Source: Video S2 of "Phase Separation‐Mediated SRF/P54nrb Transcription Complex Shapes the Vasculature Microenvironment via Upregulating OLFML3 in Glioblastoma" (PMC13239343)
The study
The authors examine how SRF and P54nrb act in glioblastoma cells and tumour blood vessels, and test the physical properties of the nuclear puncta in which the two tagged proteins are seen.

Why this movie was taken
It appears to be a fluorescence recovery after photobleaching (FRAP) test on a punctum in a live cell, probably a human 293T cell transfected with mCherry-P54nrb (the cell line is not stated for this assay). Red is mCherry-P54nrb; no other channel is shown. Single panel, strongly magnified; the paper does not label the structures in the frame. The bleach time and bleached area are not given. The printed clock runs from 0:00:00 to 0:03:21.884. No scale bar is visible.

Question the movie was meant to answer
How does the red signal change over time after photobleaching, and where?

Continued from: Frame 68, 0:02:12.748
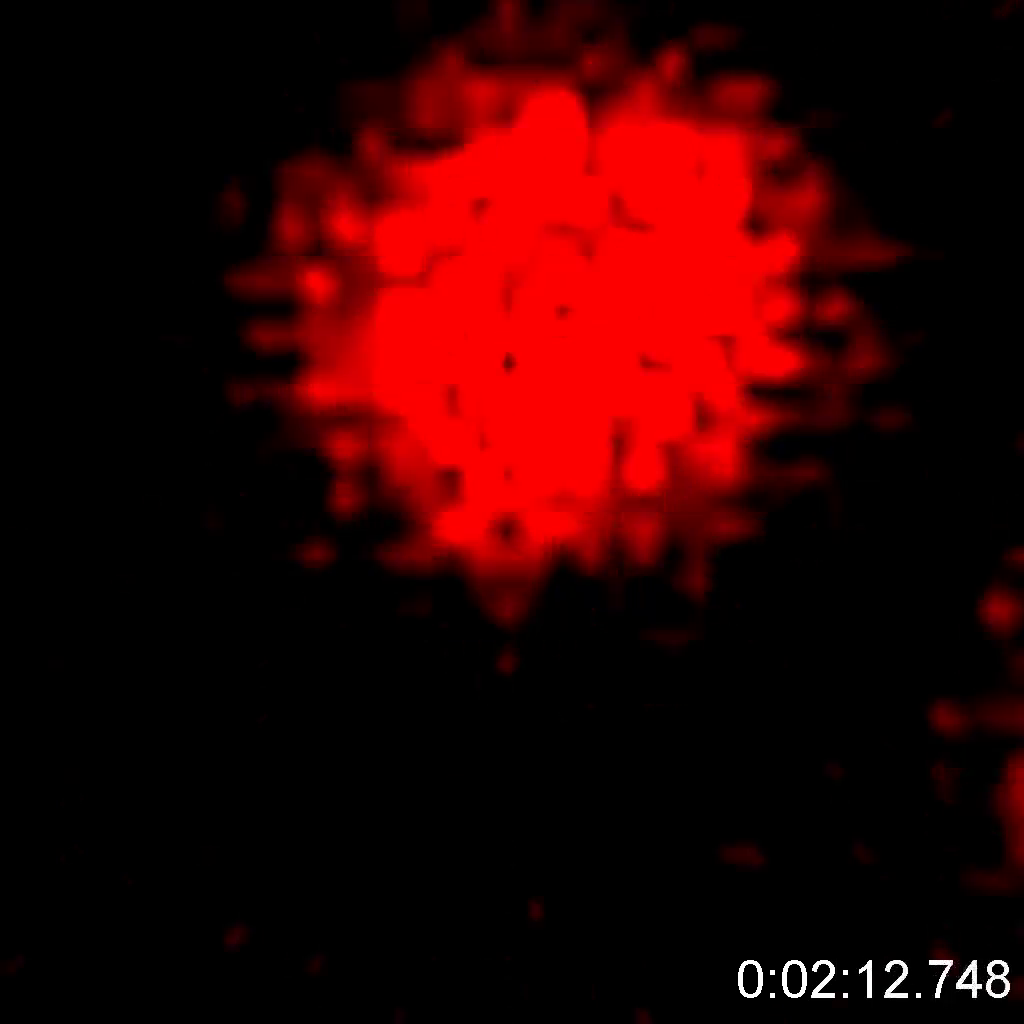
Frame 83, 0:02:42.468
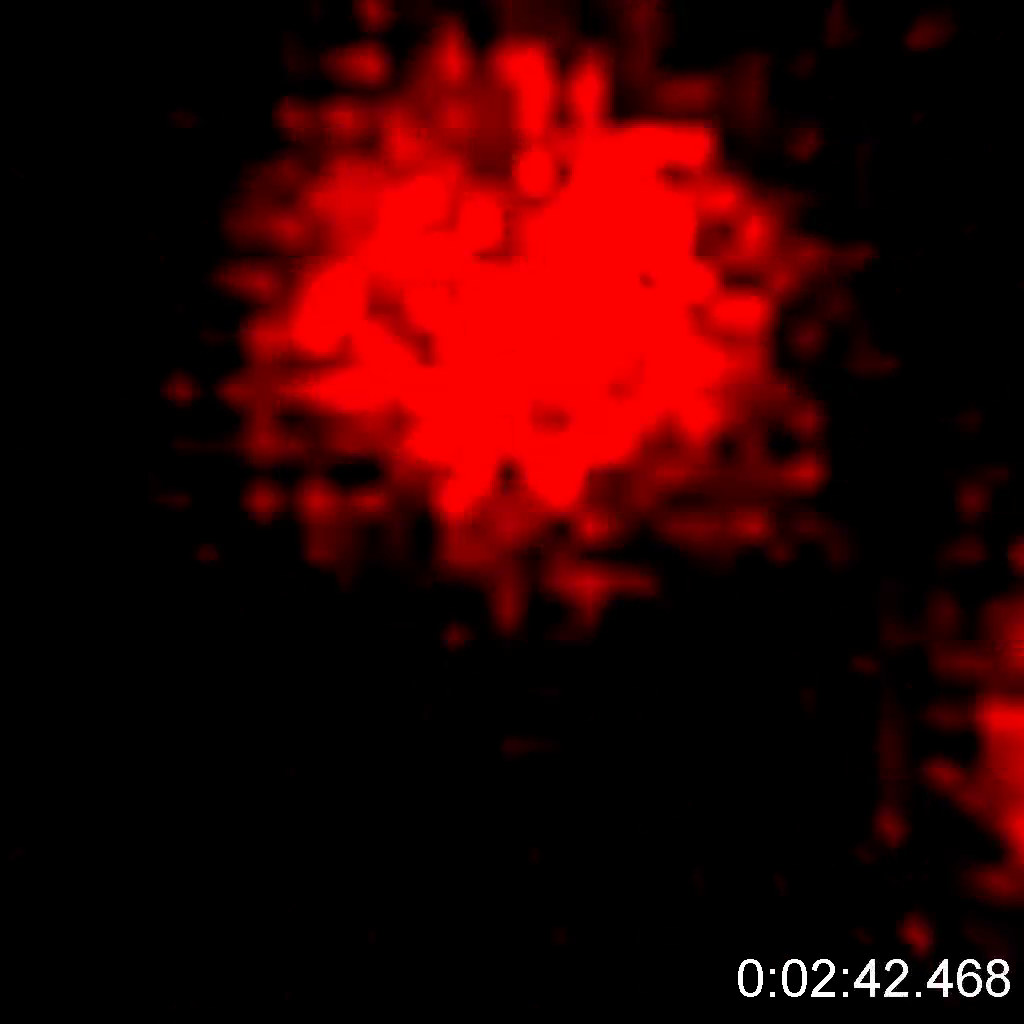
The punctum slowly adds to its recovered pool of fluorescent P54nrb and then loses part of it in one scan. The saturated area is steady from 2:13 to 2:31 and broadest at 2:36.5, when it is within about 5–10% of its pre-bleach extent and reaches the outer part of the body. Entry has probably come close to balancing exit by then, although a single high scan and saturation limit that reading. The image at 2:22.7 repeats that at 2:18.7 and adds no evidence.

At 2:42.5 the saturated core becomes about a quarter smaller and patchier, while the weak fringe persists around it. One such scan does not show that P54nrb is leaving. The loss affects the outer half of the body and spares its centre, which a slight focus change would produce; noise or bleaching by the imaging itself could contribute.

The body does not dissolve, and its faint outline remains about a tenth wider than before the bleach, so turnover within a persistent assembly still fits best. More of the neighbouring punctum comes into view because it has moved further than the bleached one, bringing the two about 15% closer than at the start. They stay separate, so there is no fusion here to test whether they are liquid, and roundness alone cannot settle it.

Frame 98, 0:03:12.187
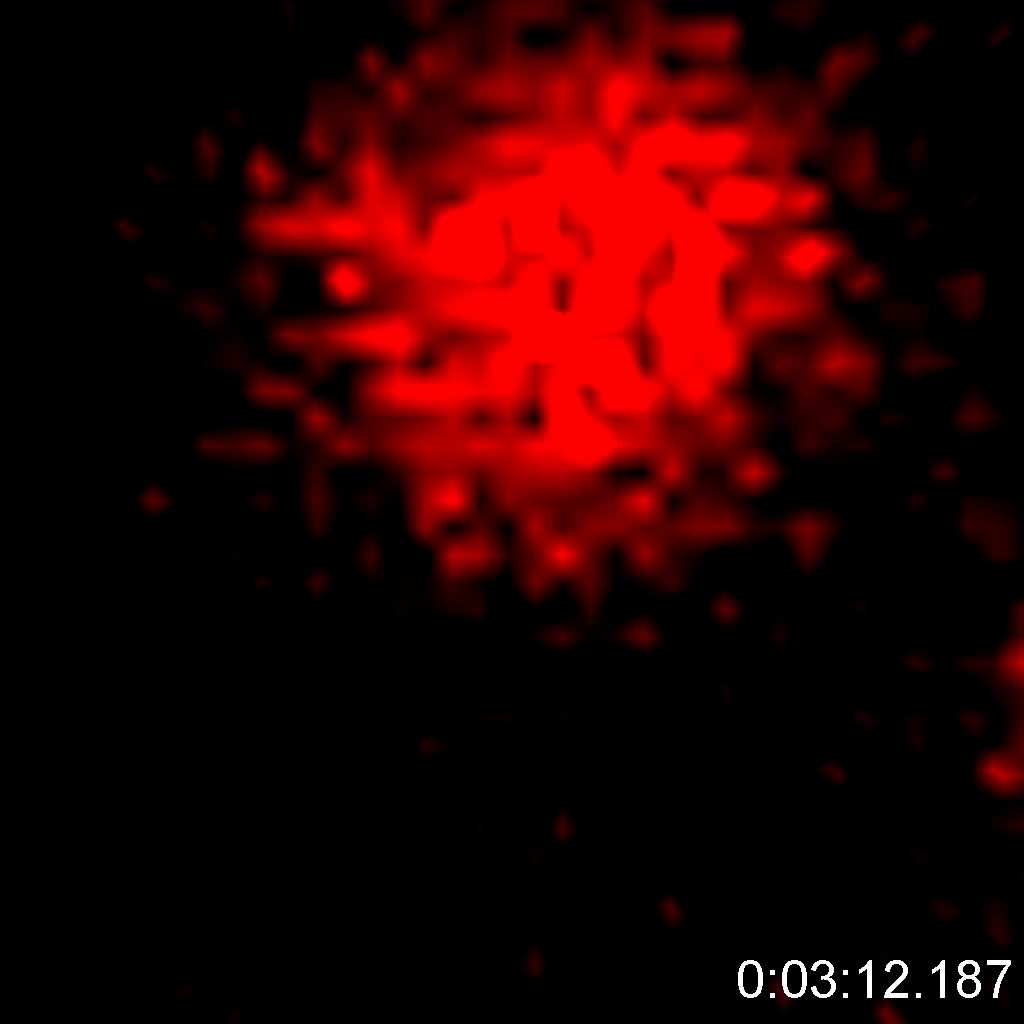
The punctum loses part of its displayed mCherry-P54nrb signal while the body itself persists. The image is held until 2:46.4. The saturated core stays at its reduced 2:42 extent through 2:58, then contracts further and is smaller and patchier at 3:02, 3:06 and 3:12. The decline therefore began at 2:42 and was not a single-scan fluctuation.

The loss is uneven: the centre stays near saturation, the outer half of the body dims by up to about a fifth, and the weak fringe keeps roughly its former extent. A bright cap inside a soft edge is what a spherical body gives when it slips away from the focal plane, so focus change is the most likely cause. Bleaching by the imaging itself probably adds to it, since bodies elsewhere in this nucleus dim slowly throughout the recording, but more gradually than this. Net release of P54nrb from the outer part is possible, and this channel alone cannot exclude it.

The neighbouring punctum also fades. In the wider view it loses signal from its partner protein as well as P54nrb between about 2:30 and 2:48, which again suits a change of focal plane better than mCherry bleaching. The earlier balance of entry and exit may therefore still describe the protein, although less of its fluorescence is captured.

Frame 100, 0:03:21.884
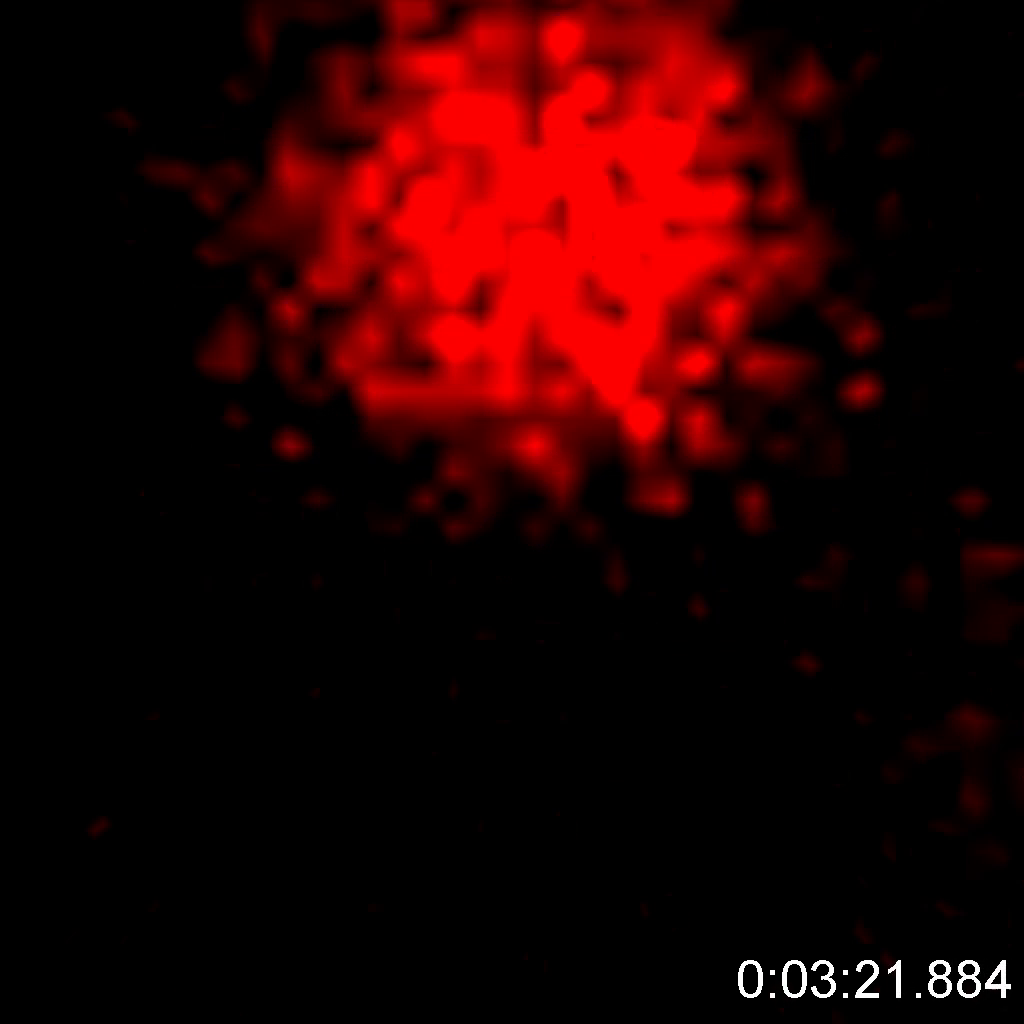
The punctum ends the movie still holding much of its recovered mCherry-P54nrb, and the decline does not clearly continue. The image is held at 3:14.2. By 3:21.9 the saturated core is patchy but similar in extent over the part still in view, so the body's fluorescence is roughly steady between these last scans. Its outermost margin is now cropped.

The punctum drifts toward the edge of view without obvious deformation. The neighbouring punctum fades further although this drift should not carry it out of view. In the wider view of this nucleus it blurs and dims in both tagged proteins, while several other bodies become sharper. The focal plane has therefore moved through the nucleus, or the nucleus has tilted, and this probably explains much of the late dimming of the bleached body too.

Overall, P54nrb signal returned throughout a persistent body over tens of seconds, most simply by exchange with the nucleoplasm. This supports a mobile P54nrb pool but does not prove that the body is liquid: recovery of a wholly bleached body can also come from binding and unbinding at clustered fixed sites [PMC9758202]. Saturation and the focal shift prevent measuring a true mobile fraction or half-time.

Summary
P54nrb is a nuclear RNA-binding protein that can concentrate in bodies while still exchanging with the nucleoplasm. The mCherry-tagged protein begins in one rounded, saturated body, one of dozens in the same nucleus in a wider two-channel view, and stays there through 23.8 s. Between 23.8 and 33.7 s a laser destroys nearly all its fluorescence, while a second tagged protein, probably SRF, remains in the same spot, so the body itself persists. By 39.6 s patchy signal has returned in the same rounded outline. It strengthens through 1:15 and is broadly saturated by about 1:39, most simply as fluorescent P54nrb enters and bleached P54nrb leaves. It then gains slowly and is broadest at 2:36.5, close to its pre-bleach saturated extent. From 2:42 the saturated core shrinks, and from about 3:00 it covers roughly half its former area, mainly because the focal plane shifts, with some imaging bleaching. The body drifts toward the edge of view.

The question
After the bleach, P54nrb signal returns within the punctum itself, in the centre as well as the outer part, with no front advancing inward. The middle is about 10–20% dimmer than the zone around it in the first three recovering scans, and this difference is gone by about 1:20. The displayed signal is nearly absent at 33.7 s, about a fifth of its pre-bleach total at 39.6 s, two fifths at 45.6 s, three fifths at 51.5 s, and nearly nine tenths at 1:15. It is clearly weaker again by 3:21.9.

The movie answers the question partly. The direction, place and timescale are clear: half of the displayed signal is back about 15 s after the first dark scan. Because the pre-bleach body is saturated, the true half-time is probably longer, and a mobile fraction cannot be measured. Distant bodies in the wider view do not brighten, so the recovery is not a shared focus or detector change. It supports mobile P54nrb but does not prove a liquid body, since recovery from fixed, clustered binding sites can look the same [PMC9758202].

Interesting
1. The punctum refills after almost all of it goes dark, so a sizeable P54nrb reserve probably lies outside it, in the faint nucleoplasm and perhaps in the many other bodies. Unbleached protein above or below the focal plane could contribute. Moderate confidence; test with unsaturated three-dimensional FRAP, comparing whole-body and half-body bleaches.

2. The middle of the punctum may recover slightly later than the zone around it (40–52 s). P54nrb may mix or unbind slowly inside, but noise in three scans could explain it. Low confidence; test with faster, unsaturated scans averaged over many bodies.

3. The punctum's faint outline is about a tenth wider from roughly 2:00 onward, and its partner protein widens too. The body may gain material or loosen at its surface, but the focal plane clearly moves later, so defocus is at least as likely. Low confidence; test with z-stacks through the recovery.

